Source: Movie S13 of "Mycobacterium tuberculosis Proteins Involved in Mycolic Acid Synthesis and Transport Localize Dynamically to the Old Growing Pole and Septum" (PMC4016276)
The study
The authors tag Mycobacterium tuberculosis proteins that make or transport mycolic acids, the main lipids of the outer envelope, and film them in growing Mycobacterium smegmatis, a non-pathogenic model.

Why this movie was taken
It is a localization control for the full-length transporter MmpL3, which has twelve predicted transmembrane helices. Here only the first ten helices are fused to GFP (MmpL3-N10-GFP, green), expressed from an acetamide-inducible promoter. The bacteria also constitutively express mCherry-Wag31 (red), a fusion of a protein known from earlier work to organise polar growth. Live bacteria grow under an agar pad with 0.02% acetamide at 37°C; wide-field fluorescence. Left panel: bright field (blue), GFP and mCherry merged. Right panel: the caption implies GFP plus mCherry, but the sample frames look GFP only. One frame per hour, printed clock 0 to 18 h; zero follows about three hours of pre-incubation on the pad. Scale bar 5 µm.

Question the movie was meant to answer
Where in the cell is the truncated MmpL3 found as the bacteria grow and divide, and how does its distribution compare with that of Wag31?

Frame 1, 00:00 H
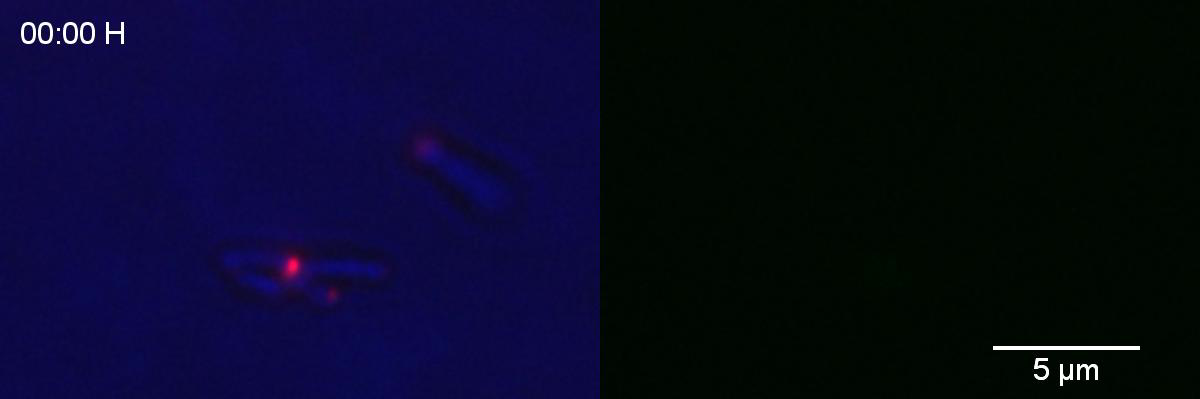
Mycobacteria elongate from their poles rather than along their side walls. Wag31, the mycobacterial DivIVA homologue, gathers at the curved membrane of the poles and later at the septum, and helps direct envelope synthesis there. Part of that envelope is mycolic acid, made in the cytoplasm and carried across the inner membrane as trehalose monomycolate by MmpL3, an RND-family transporter. This control asks whether the first ten of MmpL3's twelve predicted helices are enough to place the protein in the cell, with mCherry-Wag31 marking the growth sites. The cells presumably still have their own MmpL3, so growth need not depend on the fusion.

At the start, few bacteria are present: a lone short rod and a small cluster of rods lying against each other. Wag31 is already concentrated. It forms a weak focus at one pole of the lone rod, suggesting unequal poles, and a very bright focus where the clustered cells meet, with a smaller one nearby. The bright focus could be a septum, new poles just after division, or abutting poles; one frame cannot say. MmpL3-N10-GFP is barely above background, with at most a trace near the cluster, so despite pre-incubation little fluorescent fusion has accumulated and its location cannot yet be judged.

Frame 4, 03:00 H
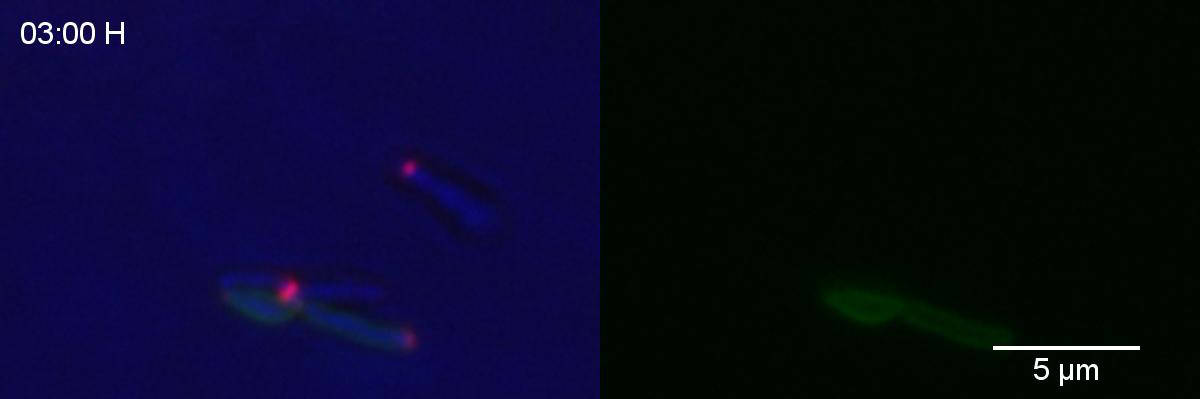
One bacterium in the cluster is growing from its pole, and the acetamide-induced fusion is now accumulating. The small Wag31 focus seen earlier marks the outer tip of the lower right-hand rod. That tip advances at a fairly steady rate, nearly 3 µm in three hours, and Wag31 stays at its end, as expected for polar growth.

MmpL3-N10-GFP is first faintly visible at 2 h and clear at 3 h, in this rod and the lower left one. It outlines both cells with a dimmer interior, which suggests insertion around the inner membrane, and it is not visibly enriched at the Wag31-marked tip. This hints that ten helices support membrane insertion but not polar targeting, though the signal is still weak.

The lone rod and the upper pair neither lengthen clearly nor make detectable GFP, so they may be metabolically inactive. The lone rod and the upper pair's junction still hold bright Wag31 foci, so Wag31 accumulation alone does not guarantee growth.

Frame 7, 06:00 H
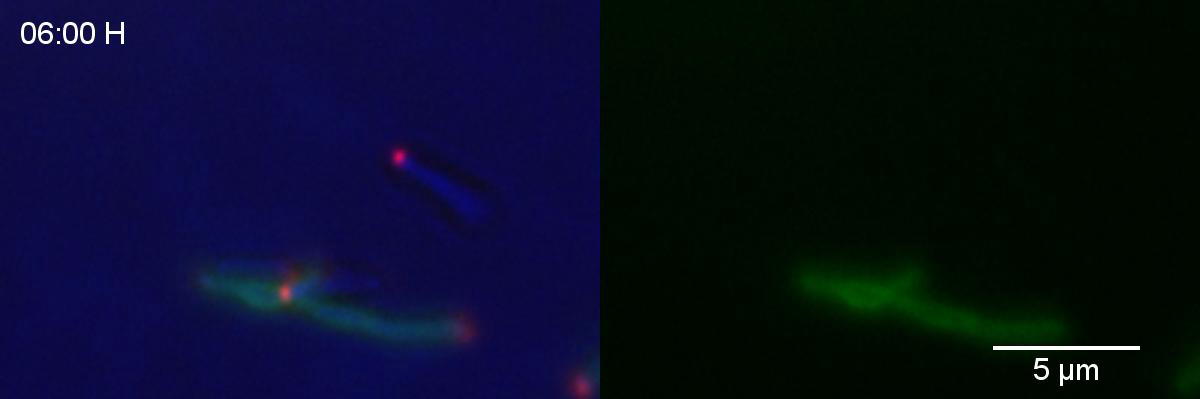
Both GFP-positive rods are now growing, and MmpL3-N10-GFP still spreads along them instead of gathering at the tips. The right-hand rod's Wag31-marked pole advances about 1.9 µm, slower than before. The left rod is growing at both ends: from 4 h it sends a new tip up across the inactive pair, and its outer end advances at a similar 0.3 to 0.4 µm per hour. Wag31 marks both of these ends by 4 h and clearly at 5 h, consistent with bipolar growth. As the new tip moves off, the bright junction focus splits and dims, so that focus, which I assigned to the upper pair, probably included Wag31 from this rod.

The fusion roughly doubles in brightness in both rods as induction continues. The left rod stays the brighter, perhaps through different expression or less dilution by growth. Through 5 h the fusion follows the cell outline, including new tips, without a Wag31-like cap, strengthening the case for unpolarised membrane insertion. Defocus at 6 h blurs that outline, so the more filled appearance is not evidence of relocation.

A Wag31 focus on the left rod at 6 h might be a septum, but division is not resolved. The upper pair shows a second, weak Wag31 focus at its far tip from 5 h. Neither the pair nor the lone rod clearly grows or makes GFP.

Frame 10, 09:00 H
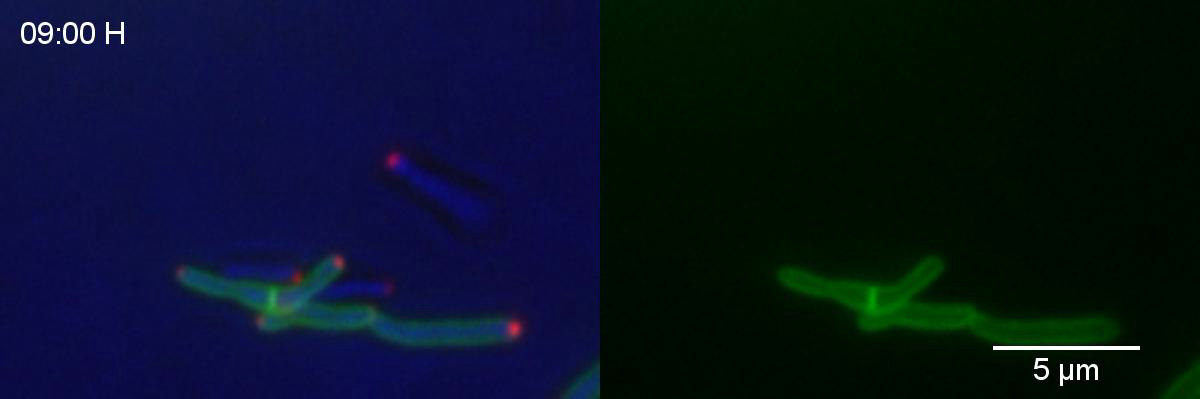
Both active bacteria have moved from elongation into division. The right-hand rod is now two cells: a kink at 7 h becomes separate, offset outlines with a notch between them by 8 h. Weak Wag31 at that boundary contrasts with its bright focus at the older outer tip, which advances another 1.5 µm. The right-hand lineage also grows at its other end: a Wag31-marked inner pole emerges beneath the left rod from 7 h and moves out about 0.4 µm per hour. The left rod extends more slowly at both Wag31-marked ends and has a transverse MmpL3-N10-GFP band from 8 h, most likely a septum.

With focus restored, the fusion traces the whole cell outline around a dimmer interior, without a polar cap, supporting unpolarised membrane insertion. The band is about 1.6 to 1.8 times as bright as the side outline. That need not mean recruitment, because a septum seen edge-on stacks two membranes and the neighbouring cell may overlap it. Wag31 forms no compact focus there, only a diffuse signal beside it. The possible septal focus at 6 h may have been the right-hand lineage's inner pole.

The upper pair keeps its two Wag31 foci at a constant spacing and does not grow. The lone rod has lengthened only about 0.5 µm in nine hours, near the limit of what can be measured here. Neither makes clear GFP.

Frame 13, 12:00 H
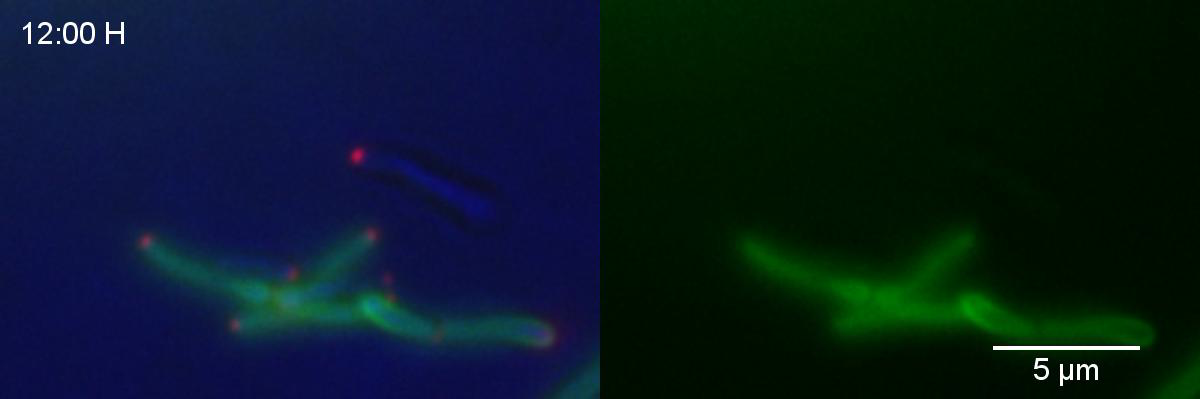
Division is now faster than in the founders, which took at least 7 h of filming to divide: the outer cell of the right-hand lineage shows a notch at 11 h, only three to four hours after its birth. Weak Wag31 lies at that notch at 12 h, so the cell is probably dividing. Its outer tip has advanced about 1.4 µm since 9 h. By 11 h the left rod's septum has resolved into a narrow notch between two cells, and by 12 h their outer Wag31-marked poles have also moved out about 1.4 to 1.5 µm. The inner right-hand cell extends at both ends, by 0.8 to 0.9 µm each.

At 11 h MmpL3-N10-GFP outlines the in-focus cells, and no bright band or cap remains at the left rod's division site. This favours stacked septal membranes over lasting recruitment. The brighter inner end of the right-hand outer cell at 12 h is probably overlap with its sister; the blur elsewhere is defocus.

The lone rod, almost static until now, speeds up about tenfold: it lengthens from about 3.8 to 5.1 µm between 9 and 12 h, mostly at its Wag31-marked pole and mostly after 10 h. Its GFP remains at or barely above background, so growth resumes before much fusion is made. The upper pair still shows no clear growth.

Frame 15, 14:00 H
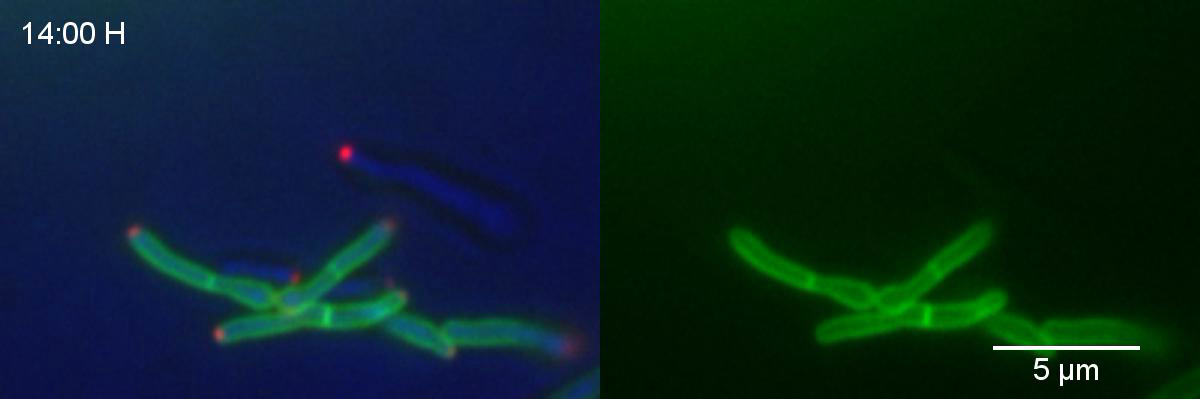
The growing bacteria are now well into another round of division. MmpL3-N10-GFP crosses three cells as transverse bands, almost certainly septa: one in each left-lineage daughter and a brighter one in the inner right-lineage cell. Defocus at 12 and 13 h could have hidden them, so their onset cannot be timed. The outer right-lineage cell has gone further: its notch sharpens by 14 h into a kink with offset outlines, and Wag31 marks a new pole there. This resembles the abrupt "V-snapping" separation known in mycobacteria, which takes about 10 ms in *M. smegmatis* (PMC4999543), far too fast to resolve here.

At least two bands lie clear of neighbouring cells, so overlap is not needed to explain them. Wag31 is not obvious on them. The left-lineage bands are about 1.3 to 1.4 times as bright as the side outline and the right-lineage band about 1.7 times. None exceeds the doubling that two stacked membranes could give, so no recruitment need be invoked. Around the in-focus cells the fusion forms an even outline without polar caps; the Wag31-marked tips are no brighter in it than the side walls. Wag31 stays focal at tips that mostly advance about 0.6 to 0.7 µm in two hours.

The lone rod keeps lengthening without clear GFP; the upper pair still does not clearly grow.

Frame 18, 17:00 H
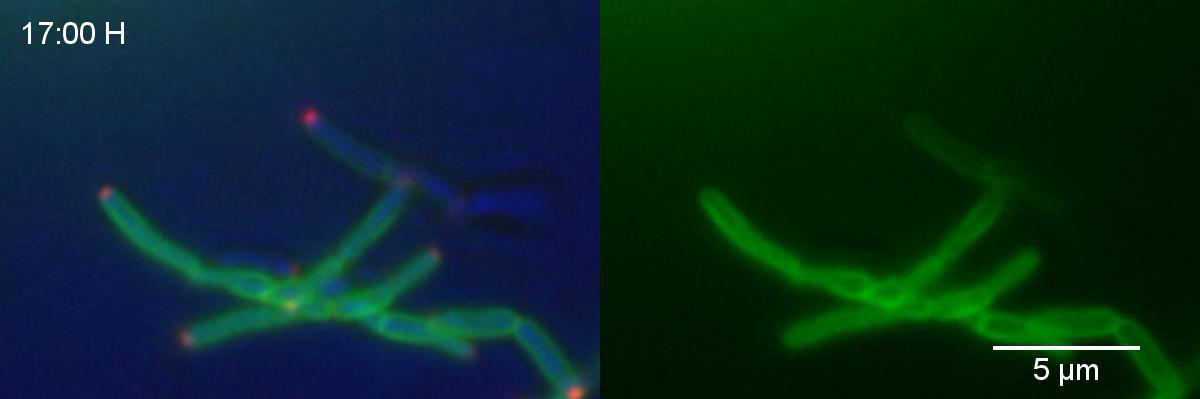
The colony is still elongating and dividing, and one septum can be followed to separation within an hour. In the outermost right-lineage cell, MmpL3-N10-GFP forms a transverse band at 15 h, nearly twice as bright as the side outline. By 16 h that site is a sharp kink between two daughters, and the outer one has swung round, consistent with V-snapping. The inner right-lineage cell's bright 14 h band is gone by 15 h, leaving offset outlines. Such short-lived bands fit stacked septal membranes better than lasting recruitment. The left lineage behaves differently: its outer daughter, which had a band at 14 h, is still end to end at 17 h, although blur hides the septum itself.

A new pole made when the outer right-lineage cell divided now grows, sliding about 0.8 µm further along its sister. A Wag31 focus sharpens at the crossing of the two lineages from 15 h, where the signal had been diffuse. It stays put, so it may mark poles that are not extending, but its owner cannot be told.

The lone rod kinks by 15 h with weak Wag31 at the bend, suggesting division, and its Wag31-marked pole advances about 1.5 µm. The segment behind that pole gains faint GFP from 16 h, so the fusion is made late there; the rear segment stays dark, perhaps inactive or out of focus.

Other Wag31-marked tips advance about 1.2 to 1.6 µm. The fusion extends along these cells without matching polar caps. The upper pair remains static.

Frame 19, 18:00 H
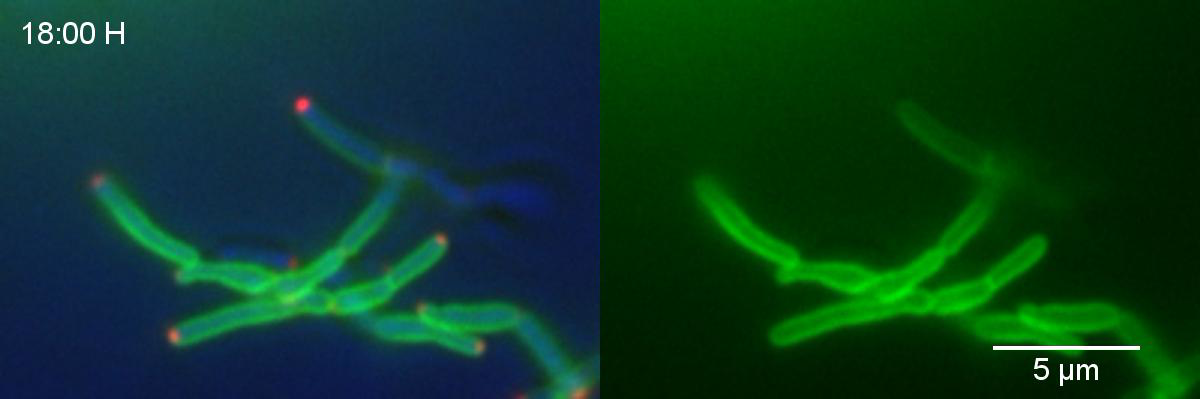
Separation continues in several cells, and Wag31 now marks poles made by those divisions. In the left lineage's outer arm, cells still end to end at 17 h have become offset rods with overlapping ends, consistent with V-snapping, and weak Wag31 sits at one new pole. This is where the fusion formed a band at 14 h, so this septum waited three to four hours before separating. In the right-hand lineage, the two cells born when the outer cell divided around 11 to 14 h lie side by side, and Wag31 marks both of their overlapping poles. Their overlap has come mainly from new-pole growth since 14 h rather than from a fresh snap.

The longer arm, of the left lineage, shows a notch where it had a band at 14 h. In the shorter arm, of the inner right-lineage cell, MmpL3-N10-GFP crosses a constriction as a band, probably a septum. Sharper focus may be revealing these two sites rather than dating their onset.

Older Wag31-marked tips, including the lone rod's, advance about 0.3 to 0.4 µm, so growth continues. The fusion outlines old and new poles without caps, and the lone rod stays faint. Ten helices therefore appear sufficient for membrane association but not polar concentration. In other work, MmpL3 lacking only its cytosolic C-terminal domain also lost much of its polar and septal accumulation (PMC6656915), so the missing C-terminal region probably supplies the targeting, although induced expression could also mask weak targeting.

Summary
Mycobacteria lengthen by adding envelope at their poles, where Wag31 gathers, then build a septum whose two sides become new poles. Two founders grew throughout, each at both ends. MmpL3-N10-GFP became visible at 2-3 h and brightened under acetamide, spreading around each cell while Wag31 stayed focal at tips that mostly advanced 0.3 to 0.5 µm per hour; the right-hand founder's leading tip began nearer 0.9. The right-hand founder divided by 7-8 h; the left one formed a septal band from 8 h and appeared as two cells by 11 h. By 14 h the fusion crossed several cells as transverse bands, and later cells kinked or slipped past each other, consistent with V-snapping. Wag31 then appeared at some new poles, one of which grew along its sister. The lone rod lagged: it lengthened by only about 0.5 µm in nine hours, then about tenfold faster from 10 h, kinked by 15 h, and its front segment gained faint fusion from 16 h. The upper pair kept its Wag31 foci but never clearly grew or made detectable fusion.

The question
The truncated MmpL3 lies along the whole cell periphery, on side walls and on old and new poles, and crosses septa as bands. Wag31 instead forms compact foci at growing tips and some new poles, so the two overlap there only because the fusion is everywhere. In in-focus cells the fusion is no brighter at Wag31-marked tips than along the sides (about 0.7 to 1.0 times). In the companion movie of full-length MmpL3-GFP, fusion at most Wag31-marked outer poles is about 1.2 to 1.7 times the side signal, so the contrast is real, though it comes from one field of each strain. Other work places full-length MmpL3 at poles and septa (PMC10148836) and finds that loss of the cytosolic C-terminal domain alone weakens this (PMC6656915). The movie answers the localization clearly for in-focus cells: 8, 9, 11, 14 and 18 h are best, and 6 and 12 h are too blurred. It answers the mechanism only partly: wide-field imaging cannot separate inner membrane from other envelope layers, and weak polar enrichment could be masked by induced expression.

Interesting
1. Wag31 focus brightness does not track growth. The lone rod's focus is bright in most frames where it is sharp, yet that cell barely grows before 10 h, and the upper pair keeps two foci about 3.1 to 3.2 µm apart from 5 to 18 h. Wag31 may assemble before, or persist without, active synthesis. Confidence is moderate; a fluorescent D-amino acid pulse with Wag31 quantification would test it.

2. The lone rod's front segment makes fusion while its rear stays nearly dark. Its two compartments may have separated before expression and differ in activity, or the rear may be defocused. Confidence is low; a membrane dye, a constitutive reporter and photobleaching across the bend would help.

3. Septal fusion bands reach about 1.3 to 2 times the side outline, within what two stacked membranes would give, and disappear at separation. The wait varies: one band at 14 h is gone by 15 h and another at 15 h is a kink by 16 h, but the left outer cell, banded at 14 h, snaps only between 17 and 18 h. Stacked membranes seem likelier than recruitment, with moderate confidence. Minute-scale imaging against a membrane dye would test both the ratio and the timing.

